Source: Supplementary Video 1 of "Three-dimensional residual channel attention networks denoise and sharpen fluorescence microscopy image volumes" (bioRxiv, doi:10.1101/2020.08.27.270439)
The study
The authors adapt a neural network (a residual channel attention network, RCAN) to image volumes and test it on fluorescence recordings of fixed and live cells, including volumes taken by instant structured illumination microscopy (iSIM), a super-resolution method.

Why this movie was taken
It is the high-illumination recording in a comparison of illumination levels for long live volumetric imaging. It shows live human U2OS cells transfected with pShooter pEF-Myc-mito-GFP, which labels the mitochondrial matrix. There is no drug or other treatment. It is a single greyscale panel, in which brightness reports GFP signal. Each frame is a maximum intensity projection of an iSIM volume, taken at high excitation intensity (360 W/cm2) with a 60x, NA 1.42 oil objective at 37 °C. One volume was taken every 5.6 s; the printed clock runs from 0.0 to 627.2 s. Some movie frames may be repeats. Scale bar 5 µm.

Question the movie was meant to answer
What do the labelled mitochondria and their fluorescence signal look like over time when a live cell is imaged repeatedly in 3D at this illumination level?

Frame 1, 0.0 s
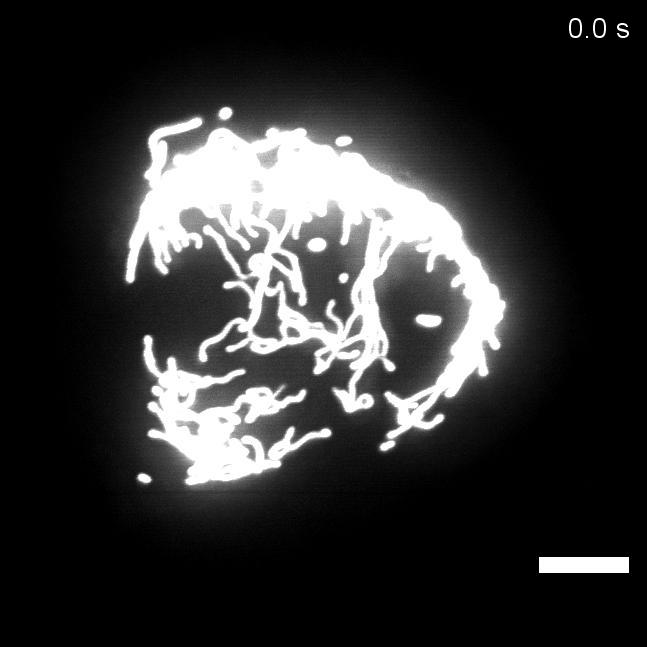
The mitochondria of this live U2OS cell form a largely tubular network, made visible by GFP imported into the matrix, the compartment enclosed by the inner membrane. From other work, such networks are remodelled continually: mitofusins and OPA1 fuse the outer and inner membranes, Drp1 constricts and divides tubules, and motors carry them along microtubules. The experiment asks how long matrix GFP and mitochondrial form survive repeated volumetric exposure at 360 W/cm2. Intense light can bleach GFP and also generate reactive oxygen species, which in other cells can depolarise, swell or fragment mitochondria, so dimming and shape need to be judged separately.

At the start the network looks healthy. Long, smooth, branching tubules predominate, with a few loops and only a handful of separate short or oval mitochondria. Most of the mass crowds into a thick arc, while sparser tubules span the enclosed area. That area is probably the unlabelled nucleus, with tubules running above or below it, though no nuclear marker confirms this and projection can make crossings look like junctions. GFP is abundant enough to saturate the display, which widens tubules, merges neighbours in the arc and could hide early signal loss.

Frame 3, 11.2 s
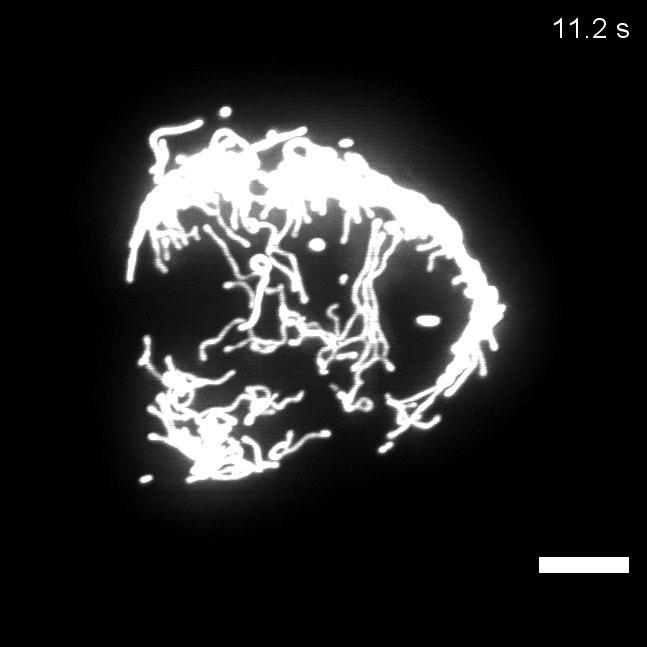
The mitochondria are losing matrix GFP fluorescence within the first few volumes while the network keeps its form. The fading is widespread and progressive over both intervals, which favours photobleaching: imported GFP has no quick way out of intact mitochondria. A drop in matrix pH could also dim GFP, and this single signal cannot exclude it.

Slender tubules over the presumed nucleus fade most visibly, whereas the looped thick tubule and the isolated ovals stay saturated, probably because they hold more GFP. The apparent thinning of tubules, and the separation of the bundle into parallel strands, mostly reflect falling saturation rather than shrinkage or fission. The fine, regular beading along them looks more like an illumination pattern than fragmentation.

Movement continues: in the smaller cluster across from the arc, one tubule tip draws back by roughly half a micrometre and a neighbouring tubule bends near its end. Most tubules otherwise hold their positions, with no swelling or widespread fragmentation, so signal loss is preceding any visible damage.

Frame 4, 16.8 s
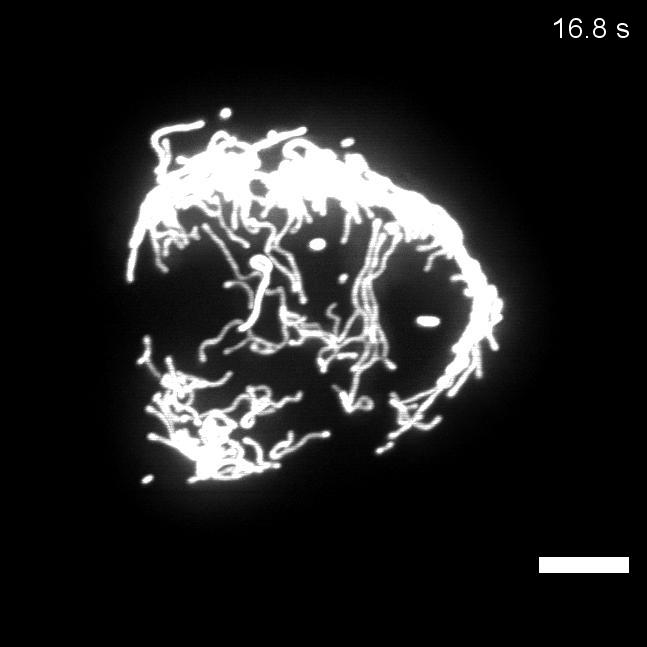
The mitochondria keep losing matrix GFP signal but are still moving and bending, so this exposure has not stopped their dynamics. The long strands beside the presumed nucleus dim further, and more individual tubules can be told apart in the smaller cluster. The thick looped tubule and isolated ovals remain saturated. This still fits bleaching best.

The thick tubule's loop flattens, its round opening narrowing to a slit. Falling saturation should widen that opening, so the loop has probably tightened or tilted in depth. Below the strand bundle, a kinked tubule straightens, and a short hooked tubule nearby bends into a tighter curve. In the smaller cluster, the tip that drew back earlier retreats by perhaps another 0.2 µm. Motors pulling along microtubules, or shifts of the cytoskeleton itself, could produce these movements; neither is labelled.

No tubule clearly divides or fuses, and none visibly swells.

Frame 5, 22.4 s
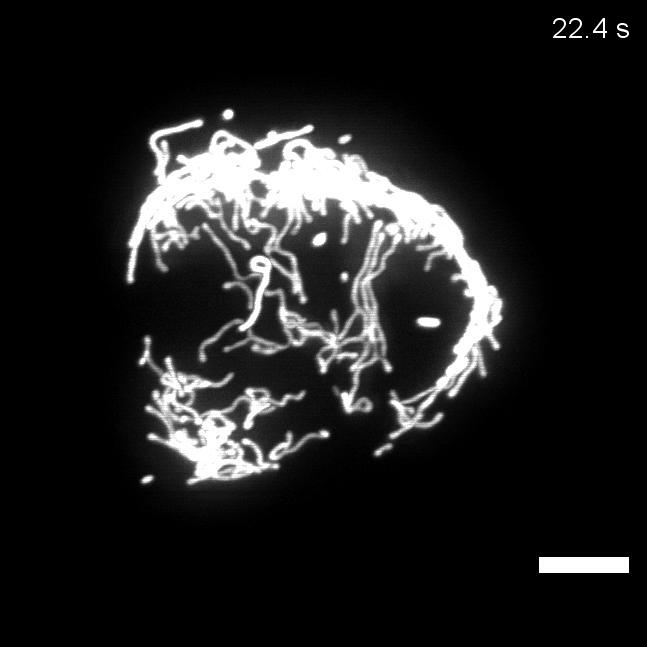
The mitochondria remain mobile and flexible while matrix GFP keeps fading, with individual tubules now resolving along the arc's edges. The thick tubule's loop has reopened, so its earlier narrowing was a brief flex or tilt rather than lasting tightening, though lower saturation may help reveal the opening.

The largest change is near the hub where several strands meet: a wavy free tubule becomes a short, straight stub. Its tip ends about half a micrometre closer to the hub, so it has probably been pulled back or tilted in depth, since straightening alone should lengthen its projection. In the smaller cluster, a curled end unfolds into a blunt, straighter tip, and the bright oval near the arc turns and shifts slightly. Motor pulling, cytoskeletal movement or thermal jostling could cause these motions.

A short piece at the arc's lower end now stands clearly apart, but a gap was already suggested, so fission is not established. No swelling appears.

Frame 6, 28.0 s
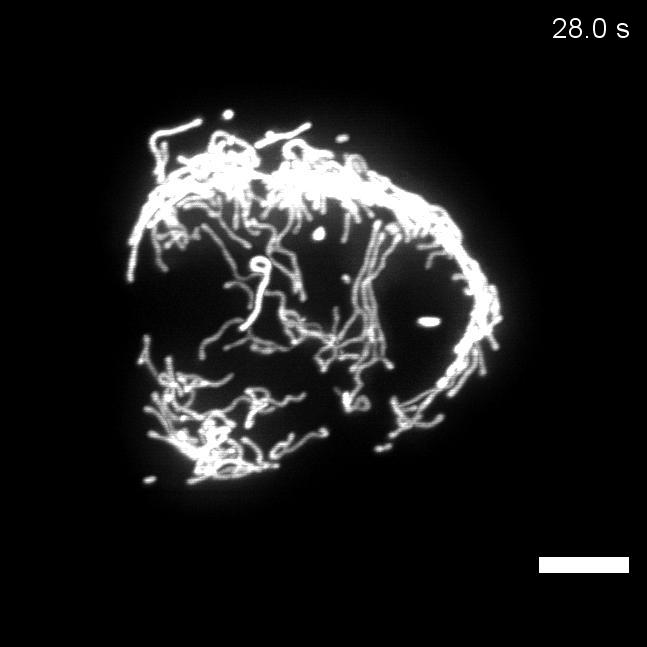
The mitochondria keep flexing reversibly as matrix GFP fades further, with more of the arc now resolving into separate tubules. The kinked tubule below the strand bundle, which had straightened earlier, buckles again into a zigzag. This back-and-forth suggests fluctuating forces from motors or the cytoskeleton, or thermal bending, rather than steady transport. In the smaller cluster, the blunt free end facing the presumed nucleus curls into a small hook.

The short piece at the arc's lower end pivots while the neighbouring tubule end stays nearly in place. That supports its being a separate mitochondrion, but not that it divided during the movie. The bright oval near the arc turns again, becoming more upright and rounder in projection. This is more likely rotation than swelling, since no similar rounding appears among the tubules.

The thick loop stays open and still saturates the display, while the thinner strands continue dimming. Form and mobility are still outlasting signal, consistent with bleaching ahead of visible photodamage.

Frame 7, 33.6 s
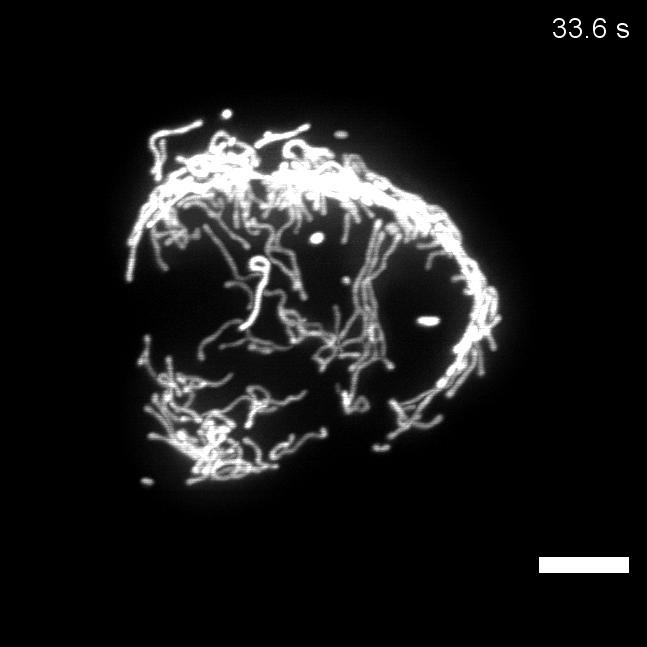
The mitochondria keep flexing back and forth while matrix GFP fades, with no clear fission, fusion or swelling. The zigzag tubule below the strand bundle straightens again, so it has now buckled and released more than once. That fits fluctuating motor or cytoskeletal forces, or thermal bending, better than sustained transport.

The bright oval near the arc tilts over, is elongated again and shifts by about 0.2 µm. Its regained length supports the earlier reading that its rounder outline was rotation, not swelling. The detached piece at the arc's lower end and the small oval beyond the smaller cluster also pivot slightly, as free mitochondria can.

The thick looped tubule's stem is starting to drop below saturation, suggesting that even this GFP-rich mitochondrion is bleaching. A small oval outside the arc dims noticeably as it shifts; a change in depth or orientation may add to its bleaching. Across the arc, more tubules separate visually as saturation falls.

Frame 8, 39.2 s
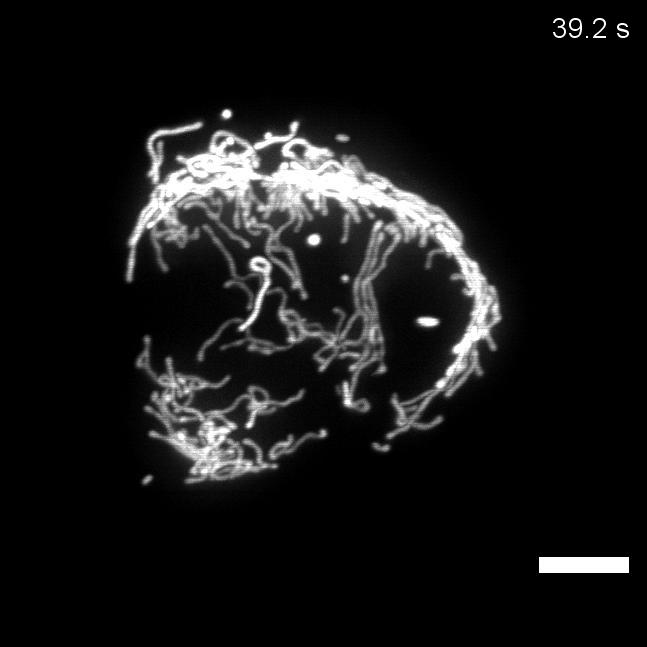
The mitochondria are still bending strongly within a single 5.6 s interval as matrix GFP fades, so mechanical activity persists. The separate tubule outside the arc shows it best: its nearly straight outer end folds sharply away from the arc, moving its tip by roughly 0.8 µm while its other end stays almost in place. A pull or push on one end, perhaps from a motor or moving cytoskeleton, fits better than drift of the whole mitochondrion.

The stub at the strand hub curls into a hook, and a strand foot nearby swings inward. The oval near the arc looks round again, its second such switch, which strengthens the rotation reading over swelling. Beside it, along the arc's outer edge, a tubule arch opens out and a bead within it becomes distinct; reduced saturation probably helps, so this is not evidence of fission.

The thick tubule's stem falls further below saturation with its loop intact, consistent with bleaching ahead of visible damage.

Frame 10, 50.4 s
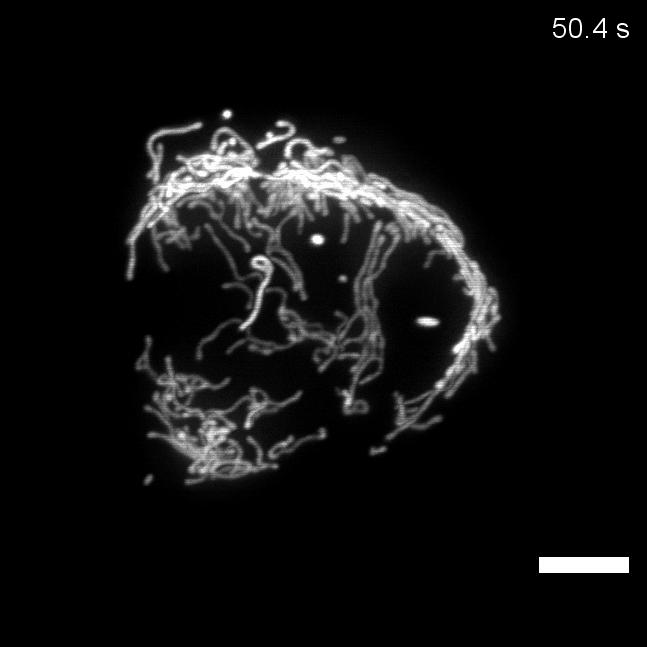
The mitochondria are still bending actively as bleaching reaches the dense arc, whose core now resolves into individual tubules. The separate tubule outside the arc keeps curling in the direction of its earlier fold: its end turns back on itself into a hook, carrying the tip about another 1 µm while the other end stays nearly fixed. This sustained bend favours a directed force on that end, probably from a motor or moving cytoskeleton, over random jostling, though neither is labelled.

At the strand bundle, one foot sweeps under until it meets or crosses a neighbouring strand, outlining a loop. Overlap in projection looks the same as contact, so fusion is not shown. The thick tubule's loop flattens again even as its signal falls, so this is probably another flex or tilt. The short piece at the arc's lower end straightens and pivots.

Even the thick tubule is now largely below saturation, while two ovals inside the arc remain saturated. No tubule clearly swells or divides.

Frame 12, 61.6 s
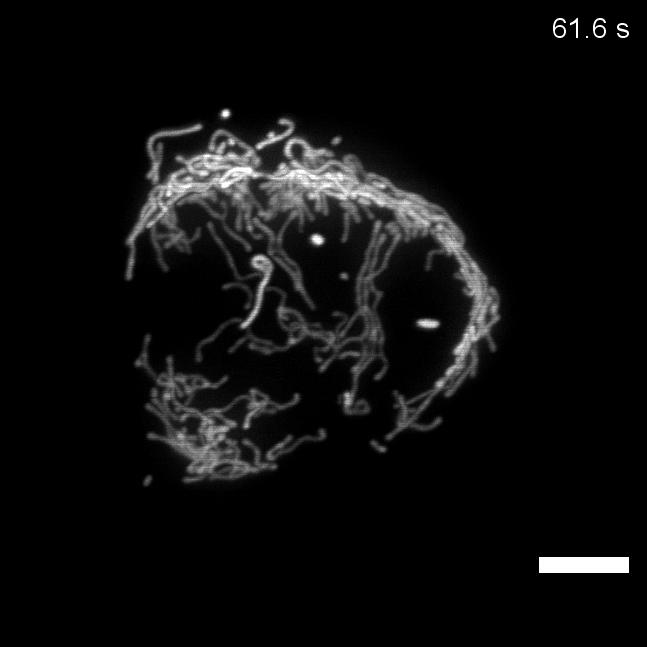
The mitochondria are still being pulled and reshaped after a minute of exposure, while matrix GFP keeps bleaching. The paired tubules beside the thick looped one barely move at first; then, within the last 5.6 s, they straighten and a thin tip advances by roughly 0.7 µm, past where the pair ended. Such a quick, directed extension suggests a motor pulling the tip along a microtubule, although one tubule sliding past its partner, or a change in tilt, could contribute.

At the strand bundle, the foot that outlined a loop swings free as an open hook. The earlier contact was therefore probably overlap or a brief touch, not lasting fusion. The hooked tubule outside the arc stops curling further and its hook relaxes slightly. Below the arc, the short piece pivots again, as a free mitochondrion can.

Falling saturation now reveals a hairpin-shaped tubule in the arc's core. It is at least as bright as the round inner oval, while the elongated inner oval and the thick looped tubule have dropped below saturation, so the arc too contains GFP-rich mitochondria. No clear swelling or fragmentation appears.

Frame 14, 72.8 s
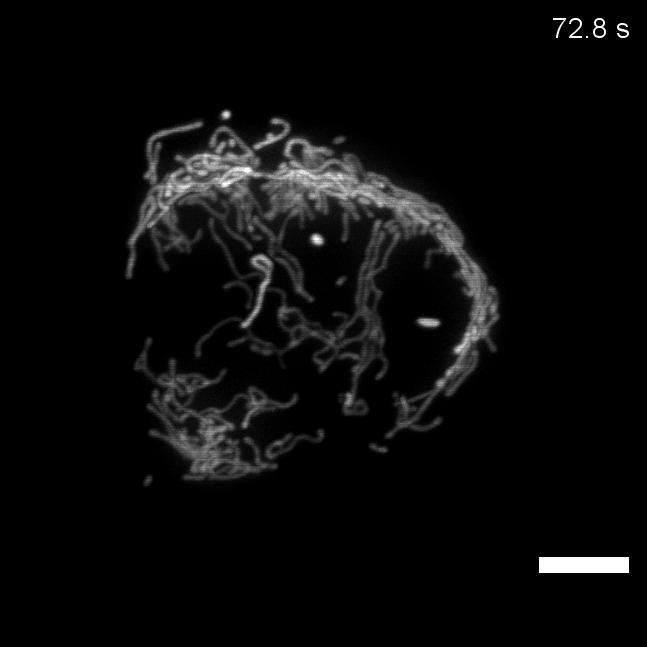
The mitochondria are still flexing, but some of the recent reach is reversing while matrix GFP keeps bleaching. The paired tubules beside the thick looped one bow again, and their thin tip draws back by roughly 0.4 µm, mostly in the first 5.6 s. The earlier advance was therefore a brief excursion rather than the start of sustained transport. A motor letting go, opposing motors, elastic recoil or a change in tilt could all explain it.

The hooked tubule outside the arc shifts its bend by about 0.25 µm but stays hooked, while the neighbouring arch sharpens from a rounded to a more pointed outline. The thick tubule's loop flattens once more, another flex or tilt. The small free ovals elongate or turn in projection, and the short piece below the arc pivots nearly level, consistent with rotation.

Even the round inner oval and the arc's hairpin tubule are now slipping below saturation, so bleaching is reaching the most GFP-rich mitochondria. No clear fission, fusion or swelling accompanies it.

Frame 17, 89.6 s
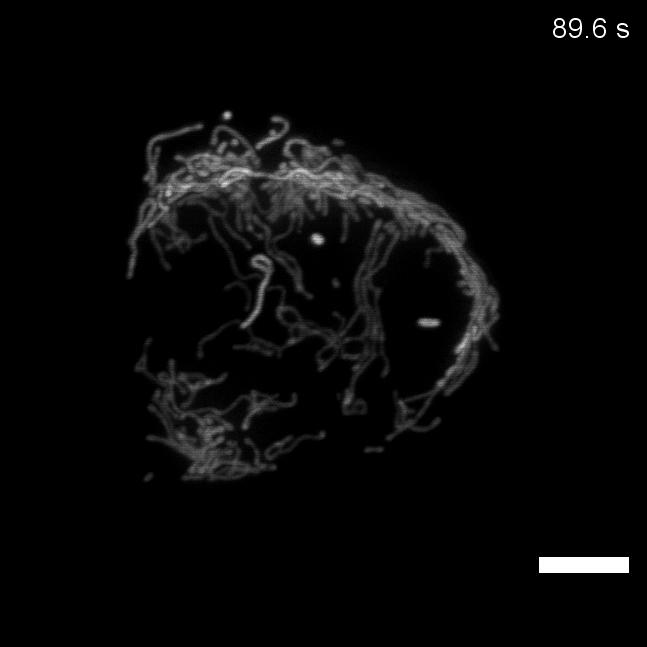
The mitochondria keep flexing while matrix GFP bleaches smoothly across the cell, until nothing saturates the display. With the thick tubule and elongated inner oval now well below saturation, their intact outlines are more convincing evidence against swelling. The round oval inside the arc remains among the brightest.

The tubule arch outside the arc first leans by almost 0.5 µm toward the long bent tubule and sharpens further, then swings partly back and rounds out by the end, so its sharpening was reversible, like the other bends. Beneath it, two small bodies stay distinct, as they already were, so this is not evidence of fission. Near the strand hub, tubules rearrange into clearer loops and a hooked foot opens out straighter; projection cannot tell new junctions from crossings.

The short piece below the arc finishes levelling and shifts about 0.3 µm away from the arc's end, while its apparent lengthening probably reflects rotation into the imaging plane. The thick loop and hooked tubule barely change, so movement is local rather than whole-cell drift.

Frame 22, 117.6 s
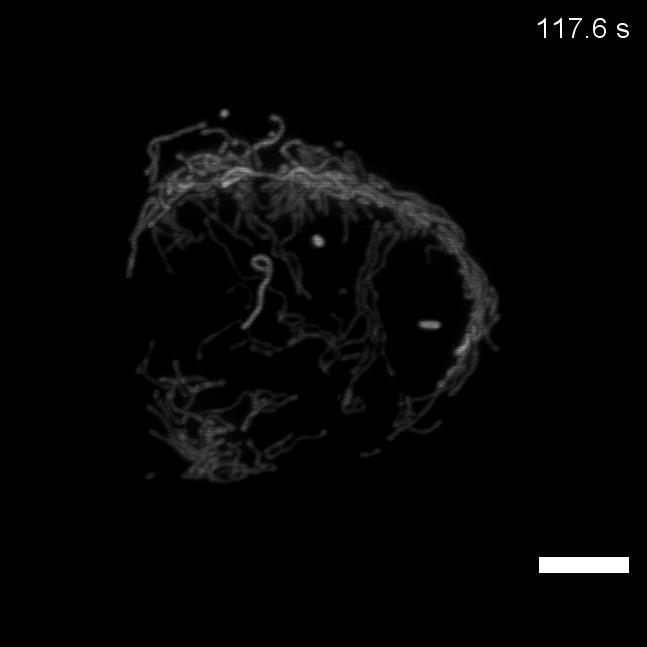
The mitochondria are still being bent and repositioned nearly two minutes into exposure, while matrix GFP keeps bleaching. The tubule arch outside the arc does most of the moving. Its free limb lifts by about 0.7 µm up to 106.4 s, bringing the crown against the bright round mitochondrion lying beyond it. At 112.0 s the round body stands clear again, so this was a brief touch or an overlap, not lasting fusion. Over the last two intervals the limb swings outward by about another 0.7 µm, flattening the arch and bringing its end beside the tip of the long bent tubule. A motor or moving cytoskeleton pulling on that end fits this directed swing, though elastic release is possible.

The hooked tubule uncurls partly, and its lower end bends to meet or cross the arch's base. That could be contact that precedes fusion, but projection cannot distinguish it from overlap. The thick tubule's loop rounds again into a ring, while an open loop beside the strand hub collapses, probably by folding or tilting.

A faint small oval drifts and lengthens in projection, consistent with a free mitochondrion turning. Weak strands are becoming hard to trace, so their apparent gaps do not establish fission; the brighter tubules remain smooth and unswollen.

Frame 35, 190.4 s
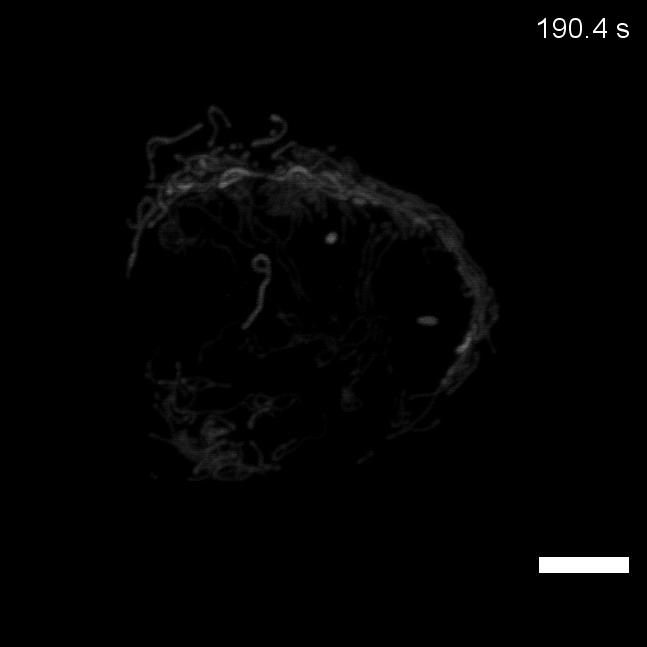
The mitochondria remain mobile after three minutes, but bleaching now limits what matrix GFP can show: strands over the presumed nucleus have nearly vanished while the thick looped tubule stays traceable, its ring intact.

The clearest event falls between 140.0 and 151.2 s, outside the arc. The arch first sinks flat; then, at 145.6 s, it rises as a tent with the bright round mitochondrion, shifted by about 1 µm, sitting on its crown. One volume later the bright spot is gone and the tubule is a smooth hairpin. Fusion that spreads the round body's GFP along the tubule would explain this. However, total signal there falls by more than bleaching predicts, so loss into another depth, or both, remains possible. The hairpin's other limb then ends freely, leaving small bodies at its former base; fission or a lost overlap could explain that. Fusion soon followed by fission is known in HeLa cells [PMC3359327], but this movie establishes neither step.

Inside the arc, the round oval jumps about 0.9 µm in the same 11 s and lengthens in projection, as a free mitochondrion can. Tubules beneath the arc's end gather into a faint rounded tangle. In other cells curling can accompany phototoxic stress, but folding and weak signal could look similar, so damage is not established.

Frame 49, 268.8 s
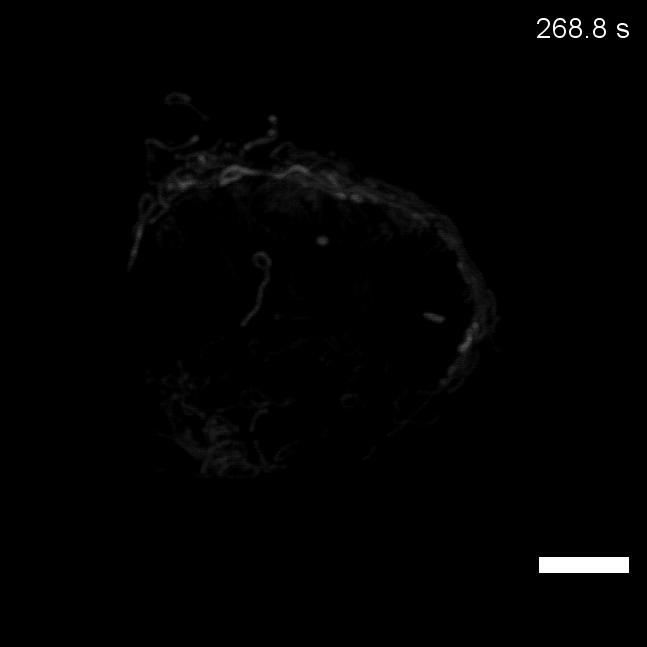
The mitochondria are still moving and curling more than four minutes in, but only the brightest can be followed. Outside the arc, the hairpin closes into a narrow loop by about 200 s and its tail lies across the tip of the long bent tubule. The two stay together for roughly 40 s while the long tubule sags from nearly straight into a shallow curve, then part at about 246 s. Brief attachment and pulling are possible, but overlap would look the same. The hairpin moves away from the arc, ending as a faint ring with a thin tail, its head displaced by about 2 µm.

The hooked tubule opens late, leaving distinct beads at its tip and bend. In other cells, beading and ring-shaped mitochondria can accompany light stress, yet one bead was present earlier and bleached links would look like gaps. Fragmentation remains unproven.

The thick tubule keeps its ring without swelling, and the round inner oval drifts about 0.5 µm. Both lose nearly half their signal while the similarly bright hooked tubule loses under a fifth. Bleaching alone would not easily separate them, so the inner mitochondria may also be leaving the imaged depth. Strands over the presumed nucleus are too dim to judge; their disappearance indicates lost signal, not lost mitochondria.

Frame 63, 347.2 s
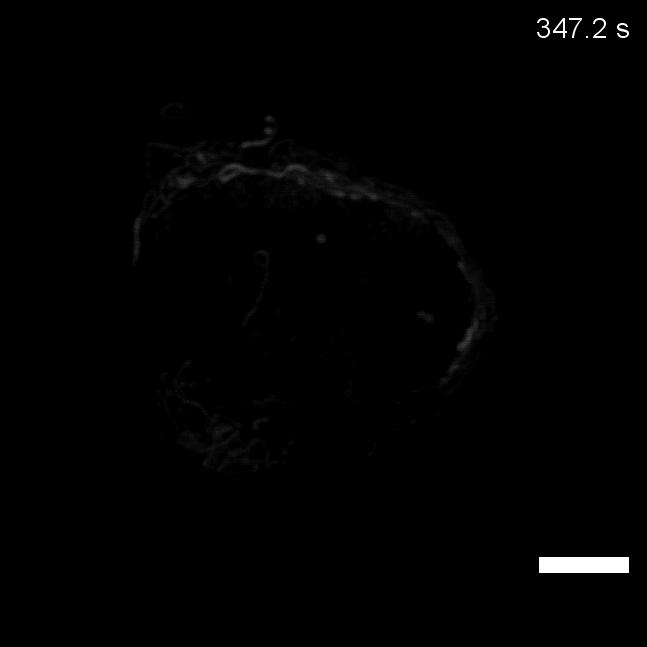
The mitochondria still move after almost six minutes, but their matrix GFP signal is clearly no longer fading evenly. The looped tubule inside the arc drops from clear to barely traceable while holding its ring and position, and both inner ovals fade with it; the arc's bright tubules dim by about a quarter and the beaded tubule hardly at all. Between 319.2 and 324.8 s the loop and both ovals each lose about a fifth of their signal, and the separate hook outside the arc more than half, while the arc's brightest tubule loses less than a tenth. A step shared by unconnected mitochondria fits a change in the depth being imaged better than bleaching, acidification or GFP loss in any one of them.

Outside the arc, the closed ring reopens into a curved hook within about 30-40 s; the hook brightens at first, then drops in that same step. The long bent tubule straightens over the reopening, its tip dropping toward the arc, consistent with release from an earlier pull. At the arc's nearer end, a loop narrows and its foot becomes upright.

A faint curve now appears between the upper bead and the stem of the beaded tubule, weakening the case for fragmentation. The elongated inner oval looks bent and possibly two-lobed, but its signal is too weak to establish division.

